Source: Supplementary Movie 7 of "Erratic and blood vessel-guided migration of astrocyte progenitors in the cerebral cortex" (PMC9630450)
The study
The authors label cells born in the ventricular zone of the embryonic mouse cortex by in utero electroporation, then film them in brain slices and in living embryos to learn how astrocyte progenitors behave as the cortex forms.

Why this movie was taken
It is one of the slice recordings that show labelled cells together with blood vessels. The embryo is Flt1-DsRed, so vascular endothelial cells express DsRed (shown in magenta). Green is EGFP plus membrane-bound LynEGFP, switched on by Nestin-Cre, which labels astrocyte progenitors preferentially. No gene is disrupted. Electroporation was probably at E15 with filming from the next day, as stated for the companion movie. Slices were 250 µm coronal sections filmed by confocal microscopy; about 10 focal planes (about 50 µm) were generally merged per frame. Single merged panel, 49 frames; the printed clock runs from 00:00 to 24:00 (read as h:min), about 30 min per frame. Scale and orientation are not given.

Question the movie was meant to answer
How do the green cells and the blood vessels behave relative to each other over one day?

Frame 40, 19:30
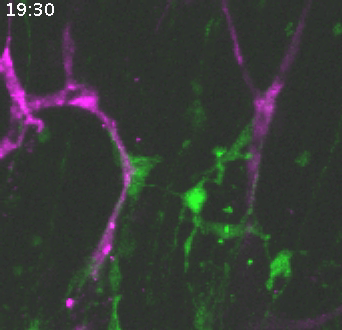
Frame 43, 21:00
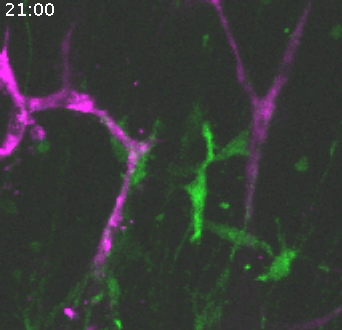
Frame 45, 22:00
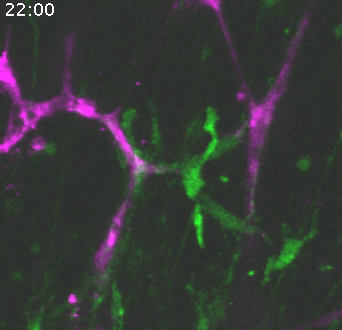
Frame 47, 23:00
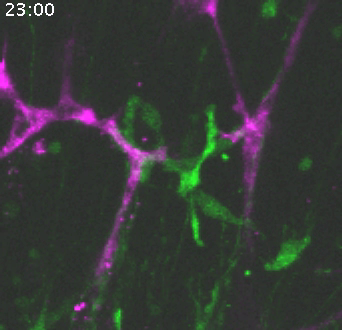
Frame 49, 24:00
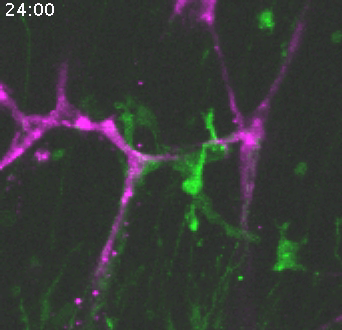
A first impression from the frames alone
A second connection forms from both sides through one multipolar progenitor. Seen: by 22:00 a DsRed filament from the bridge bend and one from the fork both point at the bright cell, each along a labelled process. They appear continuous at 24:00, crossing the cell's kinked upper arm. Repetition at a new site about eight hours after the first link makes chance less attractive. Inference: one progenitor touching two vessels could select which sprouts meet. Continuity is seen only in the last frame and in merged depth.

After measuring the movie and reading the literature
Two vessel sprouts meet along bridging astrocyte progenitors
In the last three hours of this brain-slice film, two neighbouring blood vessels each send out a sprout along a chain of several young astrocytes lying between them, and the sprouts appear to touch in the final frame, an event the authors already show in Supplementary Figure 5.

No movie here can test cause: cells were not removed, and depth was merged. With that said first, the observation holds as one event. A stub grows from the bend of the left vessel by 20:00, a filament points into the gap at 21:30, and a sprout leaves the fork of the right vessel at 22:00. The distance between bright tips falls from 86 to 25 px by 24:00. A faint strand spans the rest in the last frame, at 15.7 grey levels on average in noise of about 1.1. By a separate test the two vessels are joined in red only there, at a level that the most extreme of 360 random placements also reaches. Contact is likely; fusion is not shown. The vessels also approach, from 151 to 115 px, so part of the closure is tissue movement.

"Through one multipolar progenitor" is wrong. Dim processes from other cells, one earlier on the fork and one at the bend, make most of the path. The right sprout follows a dim process and crosses the bright arm at its kink.

Do these cells guide sprouts? Green clearly comes first in 1 of 3 links, in Movie 6, where a green cell spans the gap and an endothelial process follows. In the second link of Movie 7 the green bridge is only weakly above chance until shortly before the sprouts meet. In the first link green and red rise together by measurement, though by eye green is there earlier. A labelled strut from the bright cell to the long vessel's lower end lasted from frame 38 to 49 without gaining a sprout. Prior green at newly red pixels beat controls in 3 of 9 steps. Guidance is therefore a possibility, not a result; shared attraction to the same place is as likely.

The source paper already reports this. Supplementary Figure 5 is taken from this movie, marks three progenitors and both sprouts, and states that both vessels extended a process along them. Figure 3f gives the companion case. The text proposes support of angiogenesis and compares microglia. Vessel density was not significantly changed when Cxcr4/7 or integrin β1 was disrupted, attributed to untransfected cells. The nearest outside paper I opened, PMC4764555, describes NG2 glia bridging neighbouring vessels in embryonic forebrain.

What remains is that the figure omits an earlier link in the same film. It is one more example of the same kind, and the weaker one.

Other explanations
(a) Ordinary sprout fusion, with progenitors drawn to the same place. For: the paper's Cxcl12/Cxcr4/7 data indicate vessels attract progenitors; green-first is clear in only 1 of 3 links and one strut gained no sprout. Against: Movie 6, where a green cell spans the gap and red follows. About 0.45. (b) Sprouts overlap at different depths in the merge. For: one frame only. Against: stepwise convergence from both sides and the kink in the bright arm where red crosses. About 0.25, and compatible with (a). (c) Unlabelled microglia or NG2 glia form the effective bridge; not testable, precedent exists. (d) Bleed-through or compression: rejected. (e) Vessel approach: explains part of the closure (151 to 115 px), not the new red filaments.

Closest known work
PMC9630450 (opened): the same event in the same movie, attributed to three cells rather than one; nothing substantive is left as new. PMC4764555 (opened, passages), nearest outside paper: several NG2 glia bridge neighbouring vessels in embryonic telencephalon and their loss reduces connections; different glia, 3D confocal pictures in the passages read. PMC9699316 (opened, passages): review describing Fantin 2010, microglial bridges between adjacent sprouts supporting fusion in hindbrain; different cell. PMC3480497 (opened, passages): fewer postnatal astroglia, lower vessel density and branching. PMC6557217 (opened, passages): endothelial filopodia interlock before CNS capillary fusion. PMC6242933 (abstract only): in vivo imaging of brain capillary anastomosis, Wnt and VE-cadherin.

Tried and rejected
Prior green at newly red pixels against distance-matched pixels: higher in 3 of 9 steps (41-42, 44-45, 47-48), equal, lower or mixed in 6; the mirrored path also held green. Joining-threshold test: worked on Movie 6 as a visible case, weak on the second link, did not show green first on the first link; anchors were set by eye and then snapped in part. Random nulls contain some real vessel and green cells. Bleed-through checked and rejected.

